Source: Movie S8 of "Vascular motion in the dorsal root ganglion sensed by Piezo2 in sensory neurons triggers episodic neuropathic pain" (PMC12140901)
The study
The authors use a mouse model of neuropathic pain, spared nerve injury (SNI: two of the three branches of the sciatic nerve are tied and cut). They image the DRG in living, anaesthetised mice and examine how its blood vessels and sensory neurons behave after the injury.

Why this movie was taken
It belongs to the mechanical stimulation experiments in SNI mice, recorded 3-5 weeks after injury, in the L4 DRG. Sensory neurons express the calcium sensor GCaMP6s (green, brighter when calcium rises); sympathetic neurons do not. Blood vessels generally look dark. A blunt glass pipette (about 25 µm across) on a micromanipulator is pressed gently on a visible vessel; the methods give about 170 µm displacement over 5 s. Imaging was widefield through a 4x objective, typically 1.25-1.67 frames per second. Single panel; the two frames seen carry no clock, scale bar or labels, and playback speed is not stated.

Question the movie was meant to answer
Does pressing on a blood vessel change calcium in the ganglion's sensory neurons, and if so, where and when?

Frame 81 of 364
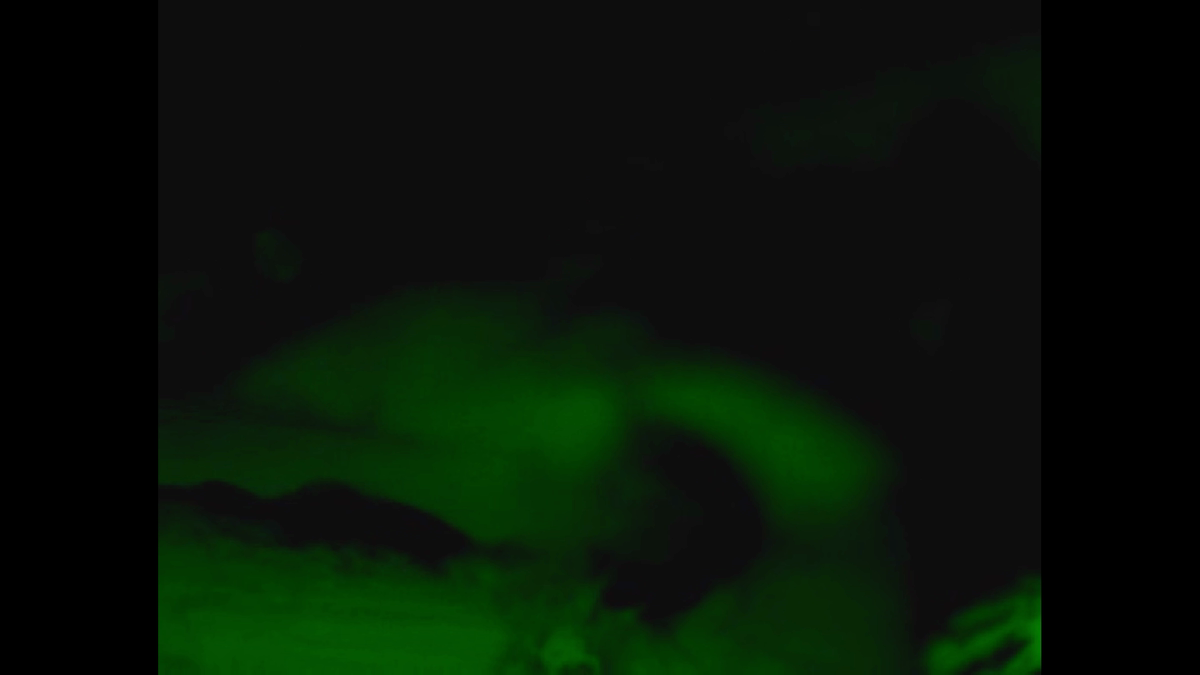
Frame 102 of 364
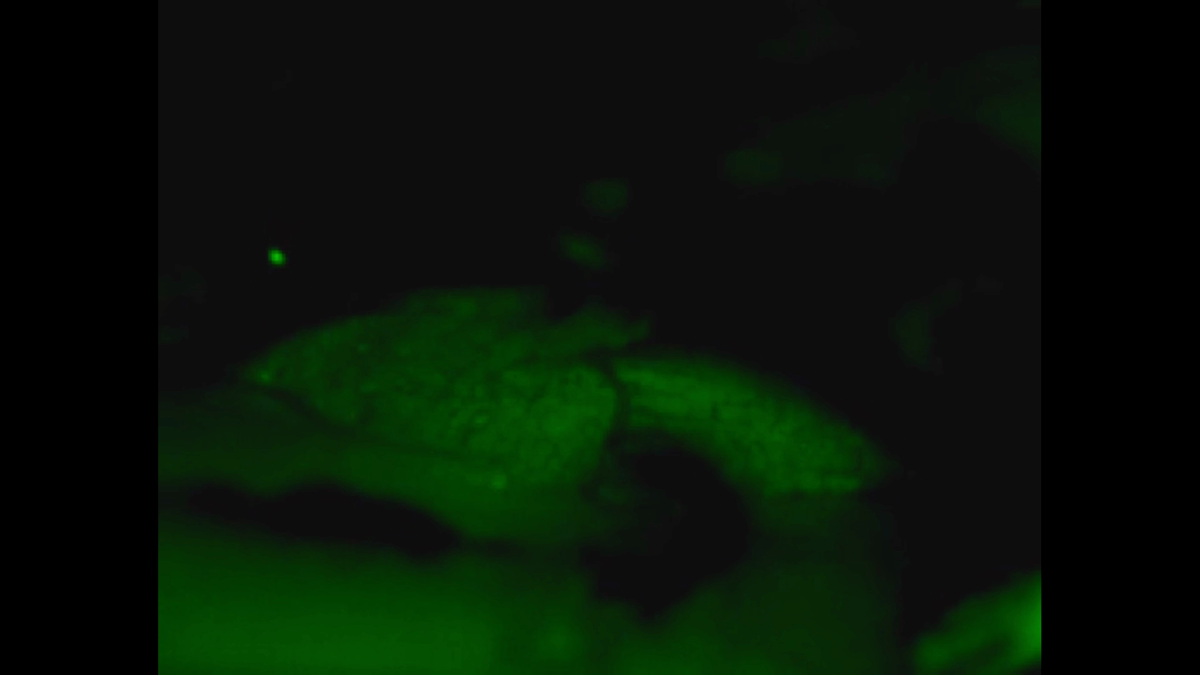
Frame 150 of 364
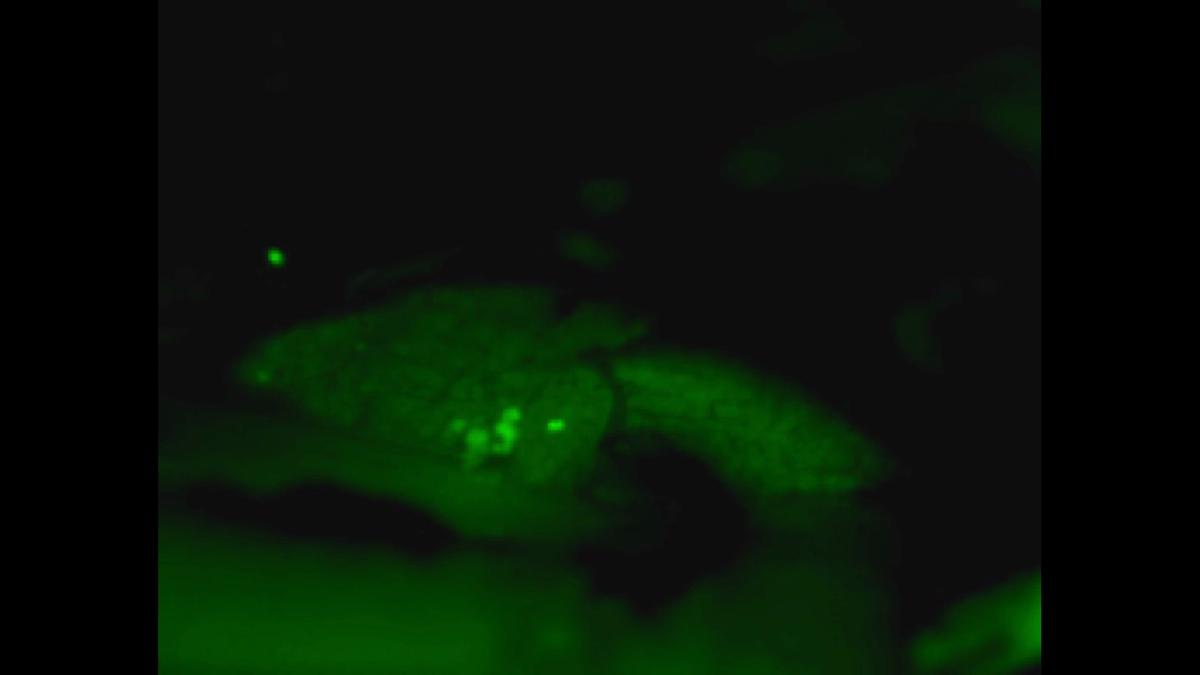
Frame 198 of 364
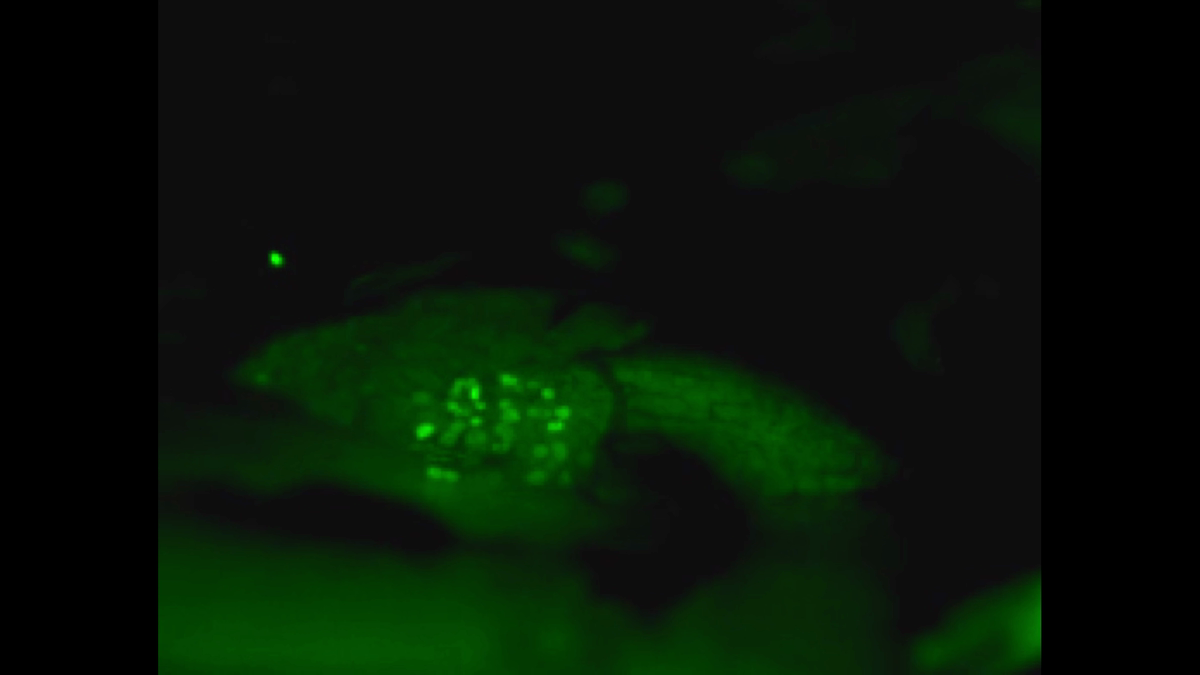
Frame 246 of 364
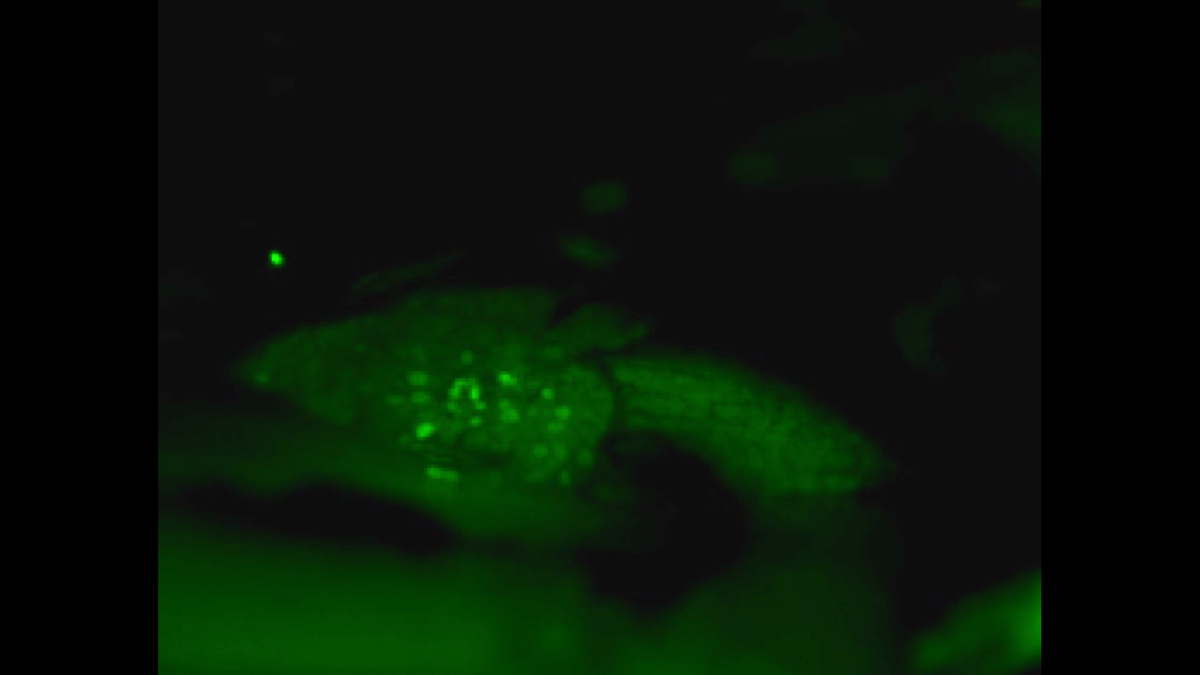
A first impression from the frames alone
A distant neuron lights ahead of the cells between it and the press. Seen: one neuron well separated from the first cluster is faint at 145 and among the brightest by 150-156. Much of the tissue between stays near baseline until about 166-176, when its neighbours join. Inference: a uniform diffusing front would not skip cells. This neuron may be unusually sensitive, belong to an injured or hyperexcitable class, or receive the signal by a privileged route such as a vessel, a glial chain or a process. Coincident spontaneous firing is also possible.

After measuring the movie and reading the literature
One early neuron inside an uneven spreading response
After a blood vessel was pressed, one nerve cell lit up before most of the nerve cells nearer the press, but a response spreading outward through cells of unequal readiness can produce such a cell, so no special route to it is needed or shown.

When the pipette presses on the injured ganglion, sensory neurons do not light together. A dark dent is visible near (505,470) by frame 123, two patches beside it light at frames 127-128, and other cells follow outward over about 140 frames. The first reader picked out one bright neuron at (554,425) that lit before cells nearer the first cluster.

That neuron is real and early. It is near baseline at frame 141 and clearly up at 145, with position steady. It starts before 8 of the 15 detected peaks nearer the dent, and 14 of the 21 nearer the first cluster's centre. Its neighbours had not risen dimly beforehand; with local glow removed, those measured start at 159 or later.

Two points change. Nothing on the straight line was skipped: that corridor stays nearly flat throughout, and the late cells lie to its sides. And 'distant' depends on where the response begins. Cells equally far from the dent on the opposite side start at 146 and 150.

Across 46 peaks, onset rises with distance from the dent (rank correlation 0.82; 0.91 by half-rise). With this cell left out of the fit, it is 0.4 SD early by onset and 1.3 SD by half-rise. Simulated spreads with the observed scatter gave at least one equally large jump in 52-93% of runs. One measure speaks the other way: by half-rise from the first cluster's centre it is 2.3-2.9 SD early, and so large a lead is expected in 39% of simulations with all peaks but only 6-8% when dim peaks are dropped. It is therefore borderline unusual by one measure and ordinary by three.

The best reading, about 65%, is a slow outward recruitment through neurons of unequal threshold and rise speed. The reader's argument that a uniform front would not skip cells holds only if the cells are alike. An unusually sensitive cell remains possible (about 20%). A private vessel or glial route is neither seen nor excluded, because nothing is labelled. Coincident firing is less likely, as the cell was quiet in the short in-focus baseline.

What is seen is timing in one event; cause is untested. The press is not repeated, and distance correlations in other movies' clusters were weaker (0.20-0.63), so no general rule is claimed.

The paper reports delayed and sometimes remote clusters and plots staggered traces without positions; Figure S5 shows only an artery. Chemical cross-excitation between ganglion neurons is already described. What is left as new is one event's spatial order. Repeating the press with vessels and injured cells labelled would decide whether this cell is special.

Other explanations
1. An unusually sensitive or hyperexcitable cell as a distinct class: about 20%. For: fast, large rise (118 units), highest resting brightness of the 46 peaks (92), borderline outlier by half-rise from the cluster centroid. Against: unexceptional by the other measures; no label or repeat. The paper finds almost all clustered neurons are injured (4 of 360 DiI-labelled; 3 of 111), so injury alone would not set this cell apart.
2. Privileged route (vessel branch, glial chain, process): about 8%. For: the paper links clusters to vessels and says evoked clusters are sometimes remote. Against: no vessel or lit path is seen, though none is labelled; the corridor stays nearly flat. Absence of a visible path at 4x is weak evidence.
3. Coincident spontaneous firing: about 6%. For: SNI ganglia fire spontaneously. Against: quiet in the in-focus baseline from about frame 94 to 141, then a long transient like its neighbours; that baseline is short and earlier frames are out of focus.
4. Artefact of drift, focus, duplicates or scattered light: about 1%.
What carries the spread (strain, vessel constriction, potassium, ATP, glia) is untested here.

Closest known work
Nearest: PMC12140901 (source, opened): same experiment; reports latency, staggered traces and sometimes remote clusters. Left as new: only the spatial order, i.e. the onset-distance relation in one event and one cell early within it. PMC4549732 (opened): states chemically mediated cross-excitation of neighbouring DRG neurons, more prevalent after axotomy; tests toxin on pain behaviour, no recruitment order. PMC11024818 (opened): in vivo satellite-glia calcium imaging; cites in vitro glial waves but found no evidence of more waves around injured neurons; no vessel press. PMC9330736 (abstract only): BzATP activates glia and raises DRG excitability in vivo. PMC3152901 (abstract only): local sympathetic-sensory interactions, electrodes. The group's earlier cluster-firing paper was not returned by search, so its content is unchecked.

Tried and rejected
A check ran out of memory; redone on a crop. Raw-threshold onsets of neighbours (150-164) moved later with surround subtraction, e.g. 159, which strengthens the early lead, against my reading. The test that intervening cells rose earlier but dimly came out negative. My first null included this cell's own residual (72-85%); repeated without it, 52-93%. The maximum-lead test is mixed: 94-100% from the dent; from the centroid 82-100% by onset but 6-39% by half-rise. Removing dim peaks lowered both the jump probability and the correlations from the dent. S4/S5 event maps gave weaker distance correlations (0.20-0.63), so outward recruitment is not claimed beyond this one event. S9 active-area peaks were read as focus or movement changes; no cluster in the frames viewed.

